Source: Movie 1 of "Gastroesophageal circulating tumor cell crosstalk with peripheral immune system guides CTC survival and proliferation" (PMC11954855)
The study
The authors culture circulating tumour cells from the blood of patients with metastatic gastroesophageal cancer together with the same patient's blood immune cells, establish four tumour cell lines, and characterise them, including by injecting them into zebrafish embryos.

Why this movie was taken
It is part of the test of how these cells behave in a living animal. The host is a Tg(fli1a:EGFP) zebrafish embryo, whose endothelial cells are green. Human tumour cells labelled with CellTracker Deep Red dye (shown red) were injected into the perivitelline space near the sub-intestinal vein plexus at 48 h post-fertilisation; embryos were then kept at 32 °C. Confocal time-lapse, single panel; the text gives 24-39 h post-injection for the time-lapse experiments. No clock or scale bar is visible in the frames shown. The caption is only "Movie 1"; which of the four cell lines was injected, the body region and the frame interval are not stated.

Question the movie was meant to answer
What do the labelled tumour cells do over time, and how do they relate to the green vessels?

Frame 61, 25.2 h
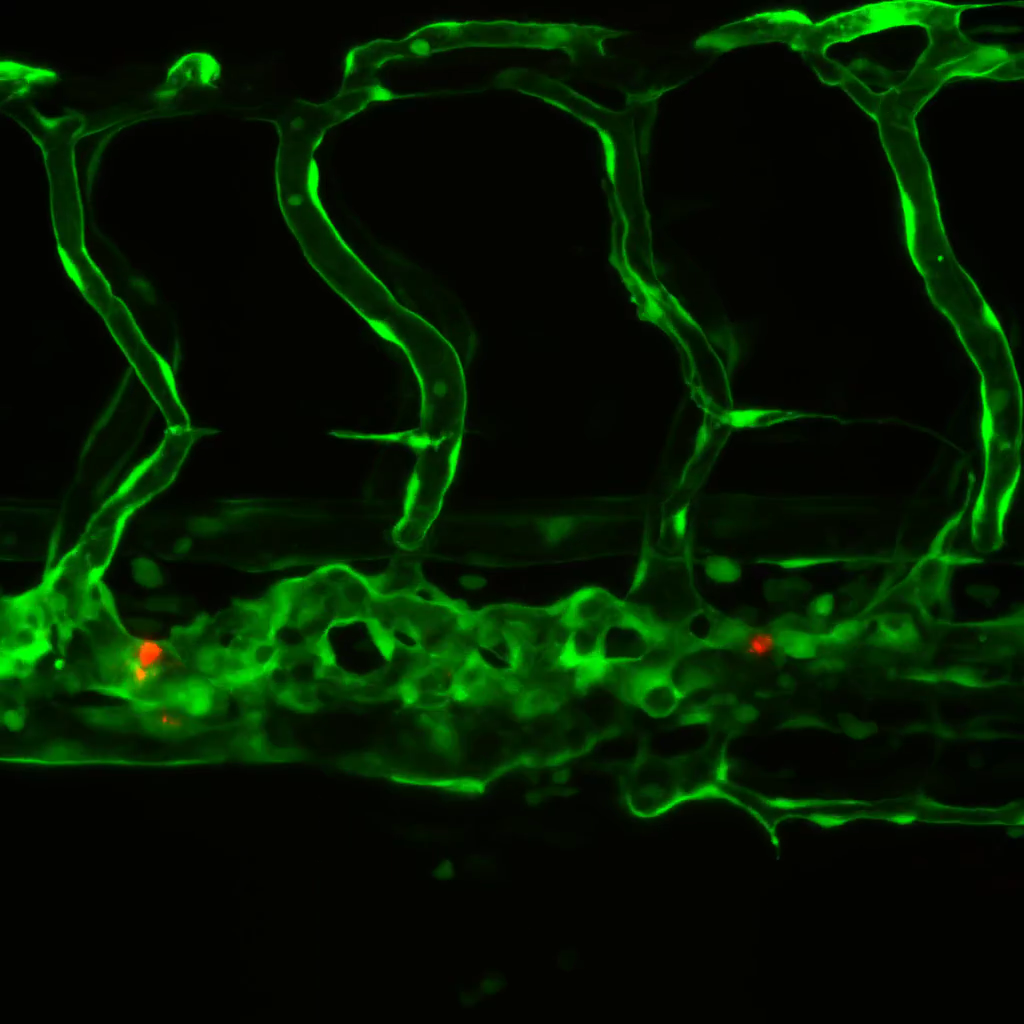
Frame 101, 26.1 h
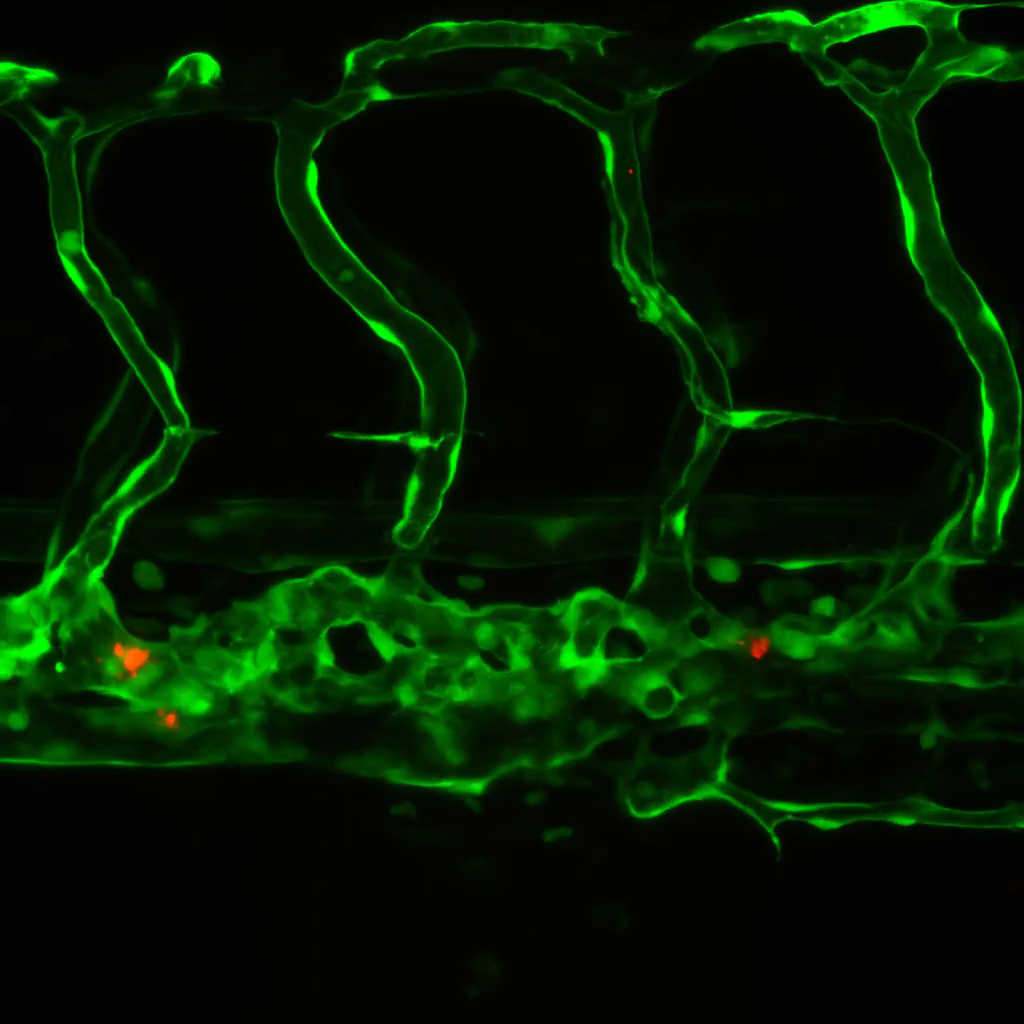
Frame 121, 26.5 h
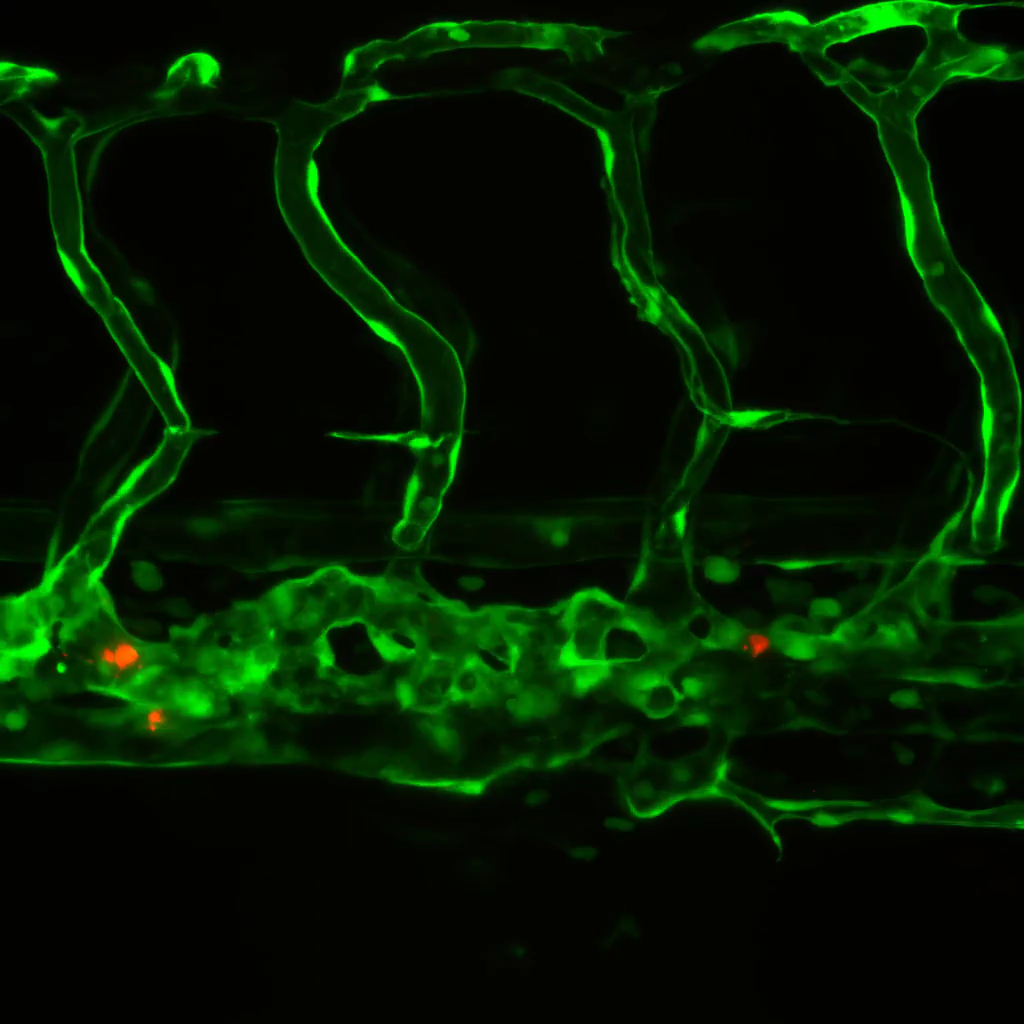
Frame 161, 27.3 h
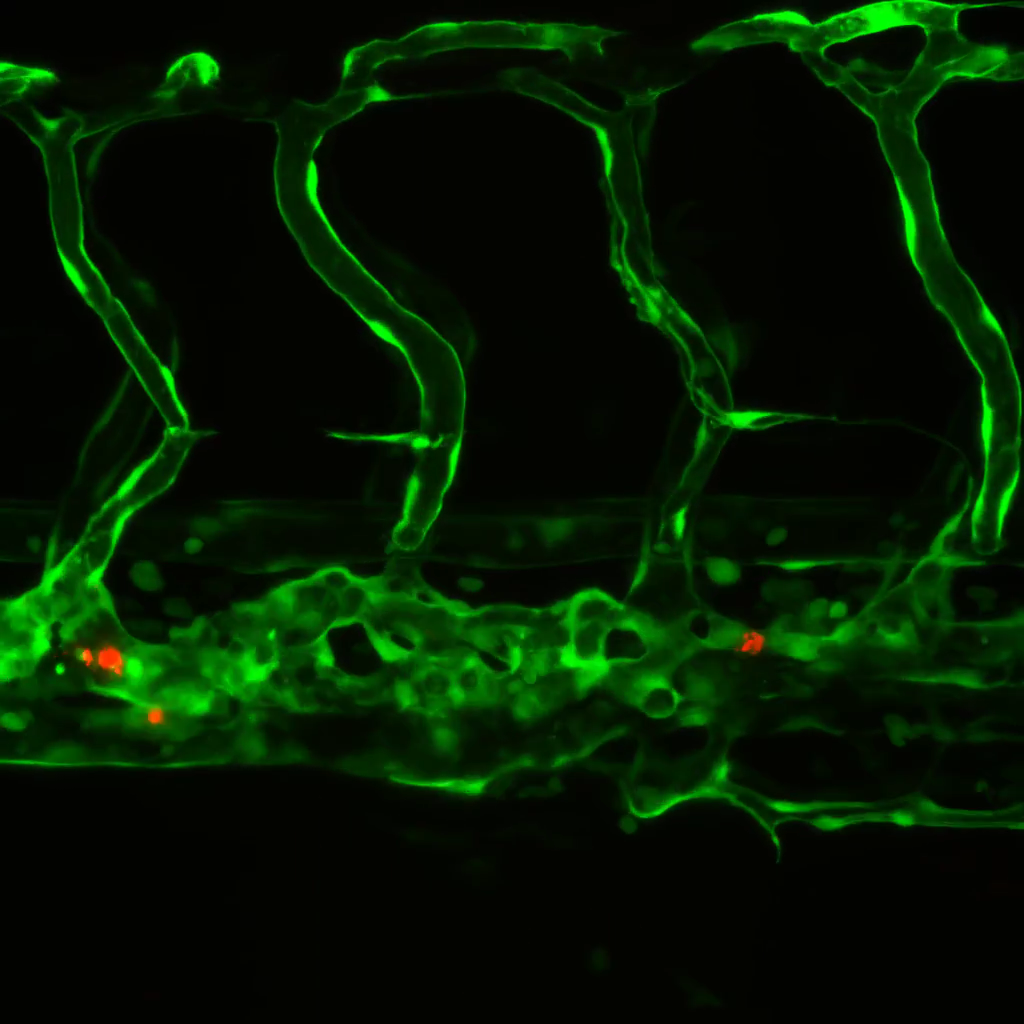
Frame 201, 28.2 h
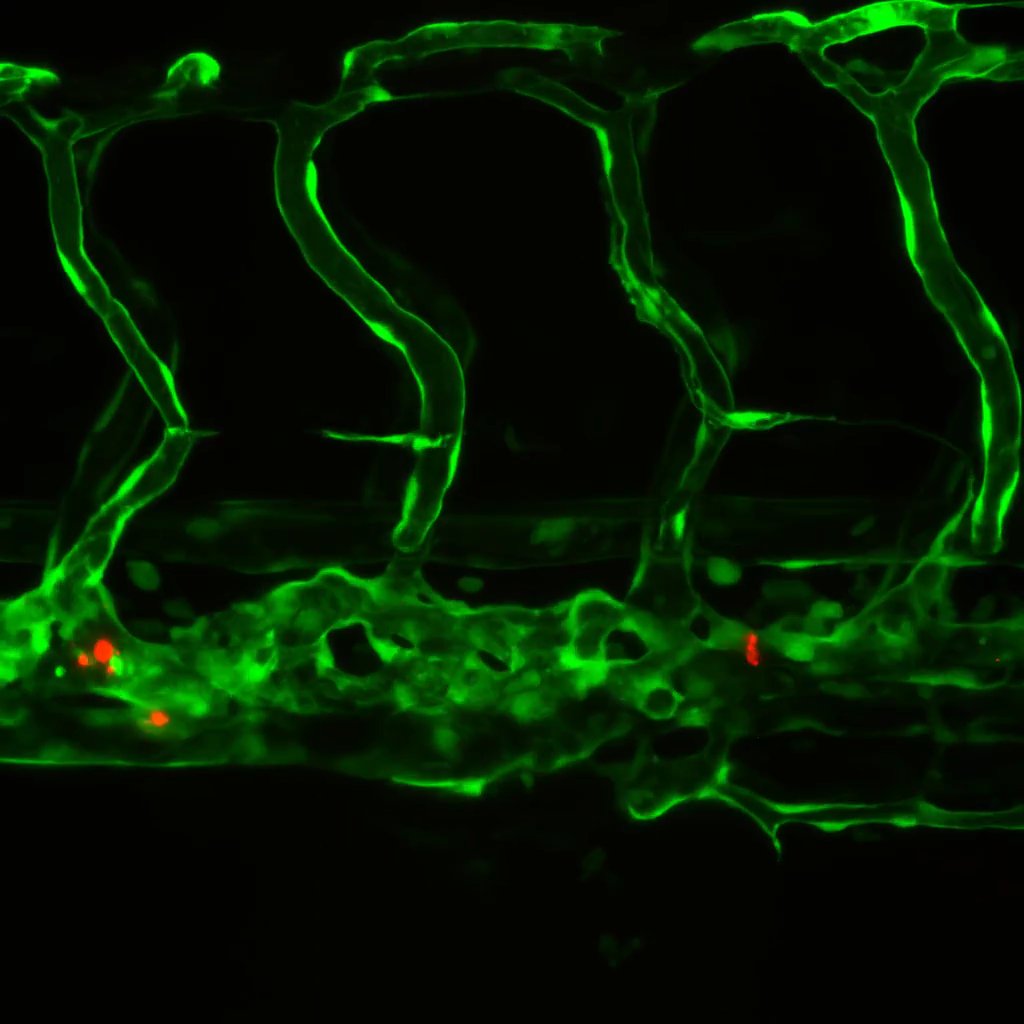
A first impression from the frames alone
An EGFP-positive body docks on the main dye group, overlaps it fully, then fades in about an hour while the dye persists. Seen: a bright oval EGFP-positive body lies close to the group at 24.0-24.4 h and is gone when a bright patch appears on the group's side at 24.9 h. A bright patch is again beside the group at 27.0-28.2 h, overlaps it at 28.7-29.0 h, dims by 29.6 h and is gone by 29.8 h. No patch is uncovered behind it and the dye stays bright. Established: EGFP dims strongly at phagosomal pH and macrophages take up apoptotic cells and fragments. Inference: the carrier may be an EGFP-negative phagocyte that ate a piece of a host EGFP cell and acidified it, while the dye survived. This would identify the carrier as host, so the later migration would not be tumour cell migration. Alternatives: depth stacking, focal drift, or a host cell that crawled off.

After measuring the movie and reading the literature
Green host bodies fade inside red-dyed cells
In one zebrafish movie, two small green host bodies each came to overlap a red-dyed object and lost their green within about an hour while the red stayed; this would fit host scavenger cells carrying tumour dye, but no test here shows that, and a green body far from any dye also vanished.

The tests that would settle this cannot be run on the movie: whether green lies inside red in depth, whether the carrier is a host cell, and whether acid dims the green. One test that could be run came out against a simple uptake story. A green dot that had been steady for most of the movie vanished within two images, far from any dye. Bright green bodies seen in only one image are also common elsewhere. Fading alone is therefore not evidence of uptake.

What remains is a timed sequence. Four moving green bodies touched red-dyed objects; two of the four then overlapped the dye and faded there, one on each of two dye groups. In the clearer case a saturated body lies beside the main group for four images, about 75 minutes, without shrinking. From the image in which it overlaps, its integrated green falls from 37k to 29k, 18k and 10k, and its half-maximum area from 262 to 93 pixels. The dye does not decline, and the frame mean and the then-steady dot exclude bleaching or defocus. A dim remnant stays at the rim for two more images, and one integral rises slightly there, so the first reader's "gone" is too strong. In the second case, 65 bright green pixels lie outside the dye, then 38 inside and 20 outside, then 1. Overlap is partial, seen in one image, and red and green are anticorrelated there. This would fit cargo ringed by dye puncta, but also two objects side by side.

A host phagocyte loaded with tumour dye is my best reading, at about 55%. It would explain the clustered round dye pieces and the onset of loss at overlap. Independent disappearance in projection is the main rival, at about 27%. A tumour cell that engulfs debris is not excluded. My earlier chance estimate is withdrawn because its tracks were chosen by eye.

The process would not be new. Macrophages in this same tissue take up EGFP-positive blood progenitors at nearly this age (PMC9524573), microglia clear endothelial cells that then fade (PMC6031709), and host cells enclose xenografted tumour cells (PMC7411039). One paper expects little transfer of CellTracker dyes (PMC10353338). Only the combination would be new.

The passages read, Fig. 2 and the supplement do not describe the event. The finding concerns two dye objects in one embryo and does not show that the study's other dyed cells are host cells. Original z-stacks and a macrophage reporter are needed.

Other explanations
(1) Overlap in projection with a body that dies, disperses or leaves by itself, about 27%. For: max projection; the dye-free dot vanished; many bodies are seen in one image only; the striped patch at k10 shows movement during the stack. The earlier chance value (p about 0.002) is withdrawn: its nine tracks were chosen by eye. With 79 tracks and about 2.8% of the area in contact range, about 2 contacts are expected and 5 seen, which decides nothing. Against: in event 1, loss starts with overlap and no equal body reappears nearby.

(2) A live human tumour cell engulfs host debris, about 10%. Nothing marks the carrier as host. Against: fragmented dye blobs.

(3) Another host carrier, such as a neutrophil, or a phagocyte beside the dye and not containing it, about 7%.

(4) Focal drift, bleaching, bleed-through or repeated frames, about 1%: steady mean and dot during event 1, low green inside bright dye at k15-k16, one image used per plateau.

The EGFP body may be endothelial debris, an EGFP-bearing blood progenitor or another fli1a-positive cell; not tested.

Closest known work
Nearest: PMC9524573 (opened). Macrophages in the caudal haematopoietic tissue take up parts of, or all of, EGFP-positive blood progenitors at 56-106 hpf, with contacts up to 45 min. Same tissue and similar age; it had an mpeg1 reporter and no tumour dye. It reports that macrophage engagement of endothelial cells was much rarer, which weakens an endothelial identity for the body.
PMC6031709 (opened): brain microglia engulf apoptotic endothelial cells, which then fade. Same sequence; other organ, phagocyte marked.
PMC7411039 (opened): a host cell encloses a xenografted tumour cell and macrophages colocalise with tumour cells. Same tumour uptake; no host EGFP cargo.
PMC10353338 (opened): DiI overestimates tumour through transfer to host tissue and dead cells. Same labelling hazard, but it expects less transfer with CellTracker dyes, which counts against my reading.
PMC10670801 (opened): patient CTCs labelled with CellTracker Red in kdrl:EGFP fish; the passages found do not treat phagocyte carriers.
Left as new: only the combination, host EGFP fading in an object that carries tumour dye, 2 events, mechanism untested.

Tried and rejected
Frame-wide dimming, drift, focus: none at the event. Bleaching: dot steady during event 1. Bleed-through: green low inside bright dye at k15-k16. Repeated frames: one image per plateau. Body moved elsewhere: none of equal brightness nearby at k12-k16 besides the fixed dot. Withdrawn from my first draft: the chance value of; "four contact-then-fade episodes" as support (only 2 overlap); the dot as a control for the whole movie (it vanishes at k28-k29). Not provable: that the k0-k1 oval is the k2 patch. Dye sum at k30 of event 2 (76.0k against 46.5k and 36.9k) may include the passing large group, so dye constancy is shown properly only for event 1.

